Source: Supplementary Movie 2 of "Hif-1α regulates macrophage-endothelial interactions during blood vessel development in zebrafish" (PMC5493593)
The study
The authors use live zebrafish embryos, including hif-1α mutants and embryos with macrophages genetically ablated, to ask how macrophages and endothelial cells interact in vessel development and repair.

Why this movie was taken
It shows a macrophage-ablated Tg(kdrl:EGFP);Tg(mpeg:NTR-mCherry) embryo in normoxia; a DMSO-treated control is in a separate movie. Endothelial cells are green (EGFP). Macrophages express nitroreductase-mCherry (red), which makes them die when the prodrug metronidazole (2 mM) is given. Single panel, lateral view of the trunk; maximal intensity projections of confocal stacks. The vessel of interest is the dorsal longitudinal anastomotic vessel (DLAV). Imaging starts at 30 hours post fertilization (hpf). The methods give 30 min between time points for up to about 16 h, but this file has about 87 distinct frames, so its interval and end time are unsure. No clock or scale bar is visible in the two frames checked.

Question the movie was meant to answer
How do the trunk vessels, especially the DLAV, behave over time in an embryo treated to remove macrophages?

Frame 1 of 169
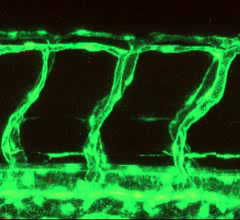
Blood vessels of the zebrafish trunk are being assembled into a perfused network. On each side, endothelial cells sprout from the dorsal aorta, climb between the somites as intersegmental vessels, and join their neighbours along the back to form the DLAV. VEGF drives sprouting, while cell rearrangement and blood pressure open and stabilise the lumens. In other vessel beds, macrophages can bridge meeting tips, help repair breaks or promote regression. Here, nitroreductase in mpeg-expressing cells converts metronidazole into a toxin, testing how the DLAV behaves without macrophages.

At the start, sprouting and most joining are already done. Kdrl:EGFP marks intersegmental vessels running from the axial vessels to the DLAV, some doubled because the projection overlays left and right sides. The thicker ones have paired bright walls around a darker core, so they probably have lumens, though flow cannot be seen. One DLAV strand is continuous across the segments; its partner is thinner and patchy, so it may be less mature, or simply deeper and dimmer. No distinct mpeg:NTR-mCherry cell lies near the DLAV. That fits ablation, but macrophages are sparse and a single frame cannot prove it. The faint yellowish patches along the axial vessels are too ill-defined to call macrophages.

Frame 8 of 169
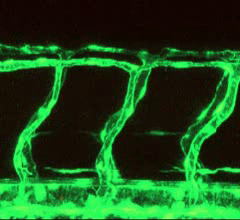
The endothelial network is being remodelled rather than built: kdrl:EGFP shows the same intersegmental vessels still joined to the main DLAV strand, with no break. The whole trunk has shifted together, so that displacement is embryo drift, not vessel growth.

The interval holds a single step between two images. Relative to the vessels, the main DLAV strand keeps nearly the same width; its broad end has mostly just come into view. One intersegmental vessel shows clearer paired walls near the DLAV, probably lumen widening, though the drift could also have brought these walls into better focus. Short endothelial links between the main strand and its thinner partner are more distinct beside two intersegmental vessels, which fits cells strengthening cross-connections. The partner remains patchy.

Just above the aorta, a thin endothelial process now extends further from its intersegmental vessel toward the neighbouring one, suggesting continued probing. No discrete mpeg:NTR-mCherry cell has appeared near the DLAV, so these small changes proceed without visible macrophage contact. A tiny mCherry-like speck by the aorta moved with the tissue; it could be cell debris or autofluorescence.

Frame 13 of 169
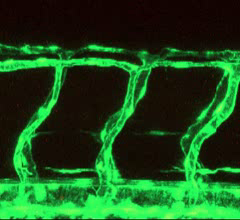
The endothelial network cannot be judged to have changed or held still here: these frames repeat one image, so no real time has passed. The unchanged DLAV links, vessel walls and process above the aorta therefore say nothing about whether remodelling has stopped.

The repeated view does allow a closer look at the anatomy. The main DLAV strand is continuous, and short links reach its thinner partner beside the leftmost and middle intersegmental vessels. In other work the DLAV begins as a left and right pair that later interconnects into a plexus (PMC8977097), so such links are probably early parts of that network.

Midway up the trunk, a spindle-shaped kdrl:EGFP-positive cell with slender ends lies near the level of the horizontal myoseptum. Lymphatic precursors settle there, but they leave the cardinal vein only at about 32–36 hpf (PMC8205915), so this cell, seen close to 30 hpf, is probably something else; kdrl:EGFP alone cannot identify it. No discrete mpeg:NTR-mCherry cell is near the DLAV; the scattered faint specks are no more than noise.

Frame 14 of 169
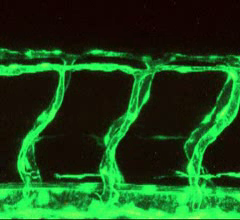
The endothelial cells adjust their thin processes while the vessel layout stays fixed, over one step between images. The whole trunk has drifted again. Measured against its intersegmental vessel, the process above the aorta has lost its fine tapered tip and now ends bluntly, so it has pulled back slightly. A faint process beside the next vessel reaches a little further. Such small gains and losses fit actin-driven probing, though a focus shift could hide or reveal tips this thin.

At the base of one intersegmental vessel, short endothelial bars now span more clearly toward a neighbouring strand, perhaps as cell contacts or merely overlap in the projection. Two short links between the DLAV strands are also clearer; both were already present, so this is not new fusion.

The main DLAV strand stays intact, with no distinct mpeg:NTR-mCherry cell beside it.

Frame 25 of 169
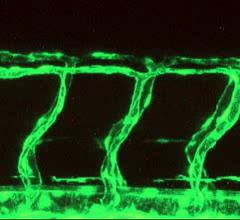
Endothelial cells keep reshaping vessels that are already connected, while thin processes above the aorta make net gains. Only one new image falls in this interval, so all the change is a single step and the stillness around it is repetition. Measured against its intersegmental vessel, the process that had pulled back now reaches slightly further, and the faint one beside the next vessel has become a longer, continuous strand. Extending again after retracting supports probing.

The short bars at the base of the leftmost intersegmental vessel have gone, with a thin horizontal process nearby, so they were not lasting contacts. Higher up, that vessel's long dark core at mid-height has largely filled, leaving small pockets below a narrow neck at the DLAV. The lumen has probably narrowed or been partly blocked by cell bodies, although refocusing could also hide it.

One link between the DLAV strands has thickened, probably as endothelial cells or their cytoplasm move into it. The main DLAV strand remains unbroken, with no discrete mpeg:NTR-mCherry cell beside it.

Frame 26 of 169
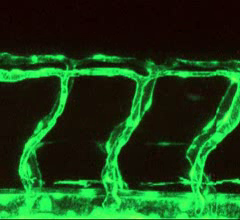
Endothelial cells are opening existing vessels and extending new processes, again without a visible mpeg:NTR-mCherry cell at the DLAV. The intersegmental vessel with the narrow neck is now wider there, with paired walls and dark pockets reaching almost to the DLAV. This probably reflects lumen expansion, driven by blood pressure or cell rearrangement.

Across a gap in the thinner DLAV partner, a fine endothelial strand now runs from the short links toward the next bright stretch. That suggests its cells are closing the gap, though better focus could also reveal it. On the deeper intersegmental vessel nearby, a bulging cell body is more distinct and lies slightly closer to the aorta after allowing for drift, fitting cell movement along the tube.

Above the aorta, one process has advanced clearly toward the neighbouring intersegmental vessel without reaching it. Another, at the base of the widened vessel, has been replaced by short spiky extensions, so probing includes both gains and losses.

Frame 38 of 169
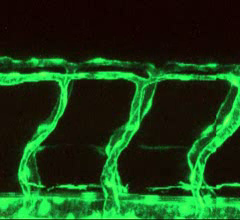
Endothelial cells are reopening a lumen in the least hollow of the visible intersegmental vessels. Its upper half was almost filled by kdrl:EGFP with small dark pockets; now a funnel opens into the DLAV and a thin core, only a little darker than the walls, runs down between them. This fits separate lumen pockets merging or inflating under blood pressure, but the core is narrow and uneven, and flow itself is not visible.

Just above the aorta, the short spikes at this vessel's base have given way to one longer process. It approaches the tip of the process coming from the next vessel, leaving only a small gap, so contact is not established. The bulging cell body on the deeper vessel is rounder and no nearer the aorta, which weakens the earlier suggestion of steady movement that way.

The links between the DLAV strands shift in shape but persist, and the thinner partner is more continuous toward the next link. The main DLAV strand stays intact, still with no discrete mpeg:NTR-mCherry cell nearby.

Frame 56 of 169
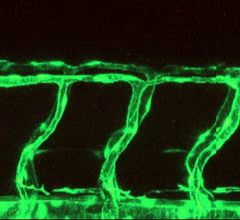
Endothelial cells briefly closed and then reopened the lumen in the intersegmental vessel that had just hollowed, so the earlier continuous core was not yet stable. The dark core first shrank to a blunt pocket beneath the DLAV, with solid kdrl:EGFP below it. It then extended down the vessel between paired walls, while a bright cell body appeared on one wall. Probably a cell body or collapsed membranes blocked the tube until pressure or rearrangement cleared it; a focus shift is possible.

Above the aorta, this vessel's process now has a branched tip that bends below its neighbour's without joining it. The next vessel has put out a longer process along the aorta. The spindle-shaped cell midway up has lost one slender end, probably by retraction.

The thinner DLAV partner curves more continuously into its cross-link, and the main strand is intact. One compact mCherry-positive body appeared transiently at the axial vessel, far from the DLAV; it could be a surviving macrophage, a dying remnant or autofluorescent debris.

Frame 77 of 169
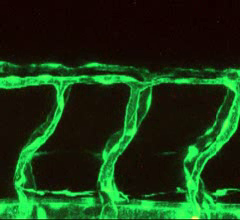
Endothelial cells are now remodelling the thin, deeper vessel beside the rightmost intersegmental vessel, probably narrowing its lower part. Its smooth outer wall broke up into bright, elongated patches. One bulky kdrl:EGFP-positive body then gathered higher up and rounded, leaving only a slender strand to the base. The cell may be withdrawing, as in pruning, or rounding for division; no daughters or full break are visible.

A compact mCherry-positive body sat over this vessel's base after that change had begun, then was seen in the axial vessel. It could be a surviving macrophage or debris, but its timing argues against it having started the remodelling.

Above the aorta, processes from two neighbouring vessels now form an apparently continuous strand, while a fine bridge in the next segment formed and broke. The recently reopened lumen has narrowed again below the DLAV, so it remains unstable. The DLAV's main strand persists, but the cross-link near that vessel has faded, weakening the idea of steady strengthening.

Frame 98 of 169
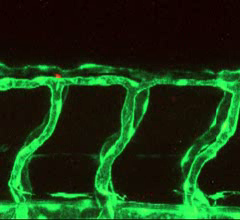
Endothelial cells are stabilising the tubes while losing fine connections. On the deeper vessel beside the rightmost intersegmental vessel, the rounded cell body became oval, then stretched down the outer wall and flattened into it. The wall above is smooth again and the slender strand below persists. This weakens the earlier pruning idea: the cell probably rounded temporarily while rearranging, or divided without resolvable daughters.

The unstable lumen in the leftmost vessel has reopened to the DLAV, with wider paired walls, probably through pressure or cell rearrangement. Above the aorta, the apparently continuous strand has broken, leaving an elongated piece with gaps at both ends, and the next segment's fine process has disappeared.

At the DLAV, the hooked cross-link beside the middle vessel has blurred and is no longer distinct, as the one beside the leftmost vessel did before it, so the two strands have lost their clearest connections; a focus change could contribute.

An mCherry-positive body has now appeared at the DLAV, between its strands, and moved along to the leftmost junction. It could be a surviving macrophage or carried debris, so ablation may be incomplete. The main DLAV strand was already intact and stays so.

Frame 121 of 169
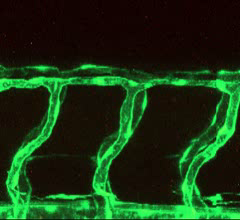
An mCherry-positive body probably patrolled along the DLAV without altering its layout. It kept moving the same way, from the leftmost junction to just beyond the middle one, about one segment in a single step between images, and stretched into an irregular two-part shape. By the next image it was gone. Its position between the strands, lingering over several images and changing shape favour a surviving macrophage over debris swept by flow, although these sightings could be different cells. The main DLAV strand was unbroken before and after, and no endothelial sprout rose where the body had been.

Endothelial cells continue remodelling lower down. Above the aorta, the isolated piece has re-extended at both ends, reaching the middle vessel and sending a faint strand toward the leftmost, while spikes on the middle vessel's other side have been lost. At the rightmost vessel's base, a solid kdrl:EGFP wedge has thinned late in the interval to a fine edge beside a darker space, fitting cell spreading or lumen opening.

Near the horizontal myoseptum, a faint strand now sits against the deeper rightmost vessel, probably after its cell shifted or retracted. Its identity is unproven and refocusing could contribute.

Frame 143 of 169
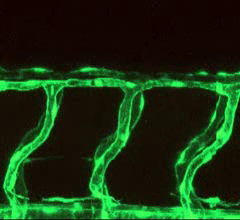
Endothelial cells are now mainly withdrawing fine processes while the main vessel layout holds. At the level of the horizontal myoseptum, a delicate kdrl:EGFP-positive strand linked the leftmost and middle intersegmental vessels. It then thinned and parted nearer the middle vessel, leaving two tapering stubs. The short strand beside the deeper rightmost vessel also disappeared, so neither gives support for a lasting lymphatic track; retraction is likely, though strands this faint could also drop out of focus.

Above the aorta, the long piece has lost its faint strand toward the leftmost vessel but keeps its other end, again showing reversible contact. A faint, branched mCherry signal appeared above the piece in the last image in which that strand was still present. It touched neither the strand nor its tip, so the timing alone shows no cause. It could be a surviving macrophage or debris.

The leftmost lumen remains open into the DLAV. The main DLAV strand is unbroken and shows small dark pockets, perhaps lumen. Its thinner partner has become patchier, no cross-link between the two has reformed, and no new sprout rises above them, so the pair is not yet becoming a plexus here.

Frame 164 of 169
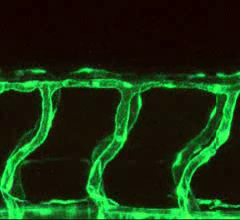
Endothelial cells are still reworking fine processes and cell shapes around a settled layout. Beside the rightmost vessel's base, a bulky, triangular kdrl:EGFP body persisted for most of the interval, then flattened late into a longer strip above the aorta, probably by spreading along it. The middle vessel's lower part now shows a distinct inner wall beside darker space, which may be lumen remodelling or separation from the overlapping vessel.

At the myoseptum level, the two stubs have stopped parting: they are faint but their gap is no wider, so withdrawal has stalled.

An mCherry-positive signal occupied the gap between the leftmost vessel's process and the long piece above the aorta. The gap was wider then and narrowed after it left, but this timing alone does not show causation. A second brief signal appeared at the thinner DLAV partner near the rightmost vessel. Both could be surviving macrophages or debris. The main DLAV strand stayed unbroken, while its partner remains patchy.

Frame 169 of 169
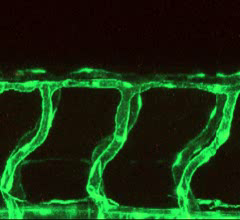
The endothelial network ends the movie with its layout unchanged: the DLAV's main strand is unbroken, its partner is still patchy, and no distinct cross-link joins them. No new sprout rises above the pair. These last frames repeat one image, so they cannot show that remodelling has stopped.

At the myoseptum level, the delicate kdrl:EGFP strand still tapers from the leftmost vessel and is faintest just before the middle one. Faint segments along the same line toward the rightmost vessel appear only as image detail sharpens, so compression had probably hidden them. The earlier parting there is therefore real only as a fading; this could be a persistent thin track of unknown identity.

A faint mCherry-like patch sits at the thinner DLAV partner near the leftmost vessel, too weak to call a macrophage.

Overall, the joined DLAV and its intersegmental lumens persisted with few mCherry-positive bodies visiting, but the paired strands gained no visible plexus. That fits a role for macrophages in plexus growth, which one treated embryo cannot establish.

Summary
Endothelial cells have already built the trunk circuit when imaging starts at 30 hpf: intersegmental vessels rise from the axial vessels and join the DLAV. The file holds 28 distinct images, each repeated about six times; at the 30 min given in the methods they span about 13.5 h, to about 43.5 hpf. The cells then mainly remodel this fixed layout. The leftmost intersegmental vessel, almost solid at first, shows a core at mid-height by 14 that has largely filled by 25. A thin core returns at 38, partly closes, reopens by 56, narrows by 77, and is open from about 91 to the end. Blood pressure and cell rearrangement probably drive this, though flow is not visible. Just above the aorta, thin endothelial processes extend, touch or nearly touch, and withdraw throughout. A cell on the deeper vessel beside the rightmost one rounds up (77) and flattens back (98). The main DLAV strand never visibly breaks. Its thinner partner gains continuity, then becomes patchy (143–169). The cross-links near the left and middle vessels, clear at 14, are indistinct by about 77 and 98 and do not return.

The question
The main DLAV strand stays continuous in all 28 images and the intersegmental lumens open, so an already joined DLAV can persist with few visible macrophages. What does not appear is a plexus. In other work the DLAV starts as a left and right pair that later interconnects (PMC8977097); here the pair loses its clear cross-links and no sprout rises above it. In the study's control movie, mCherry-positive cells lie by the DLAV throughout, small loops form, and new sprouts arch above it from the 16th of 25 images, about 37.5 hpf at 30 min intervals. The contrast fits macrophages helping plexus sprouting, but it is one embryo each, the treated one is seen at a different tilt, and its deeper strand is dim. The movie cannot test first DLAV joining, which precedes frame 1, or repair, because the main strand never breaks. Ablation is also incomplete or uncertain: an mCherry-positive body moved one way along the DLAV in three images (92–109), about one and a half segments, without a sprout following.

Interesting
First, the leftmost lumen opens and closes repeatedly (14–91). Its tube may be unstable until pressure or cell arrangement settles. I am fairly confident in the changing core, less in its cause. Imaging membranes with labelled red cells, then slowing the heart, would test it.

Second, the processes above the aorta make reversible contacts (56, 77, 98, 121). They may be exploratory branches that fail without lasting junctions or flow. Extension and loss are moderately sure; true contact is not. VE-cadherin and actin reporters would show whether junctions form, and more control embryos would show whether macrophages matter.

Third, a delicate strand at the horizontal myoseptum spans the leftmost and middle vessels at 121–133 and fades near the middle vessel from 140 on. Its stubs are present from the start, before lymphatic precursors leave the vein at about 32–36 hpf (PMC8205915), so a thin endothelial bridge or another kdrl:EGFP-positive cell seems likelier at first, with lymphatic cells possible later. Confidence in identity is low, since detail varies with compression and focus. Prox1 or lyve1 reporters, lineage tracing from the vein and vegfc inhibition would distinguish these.

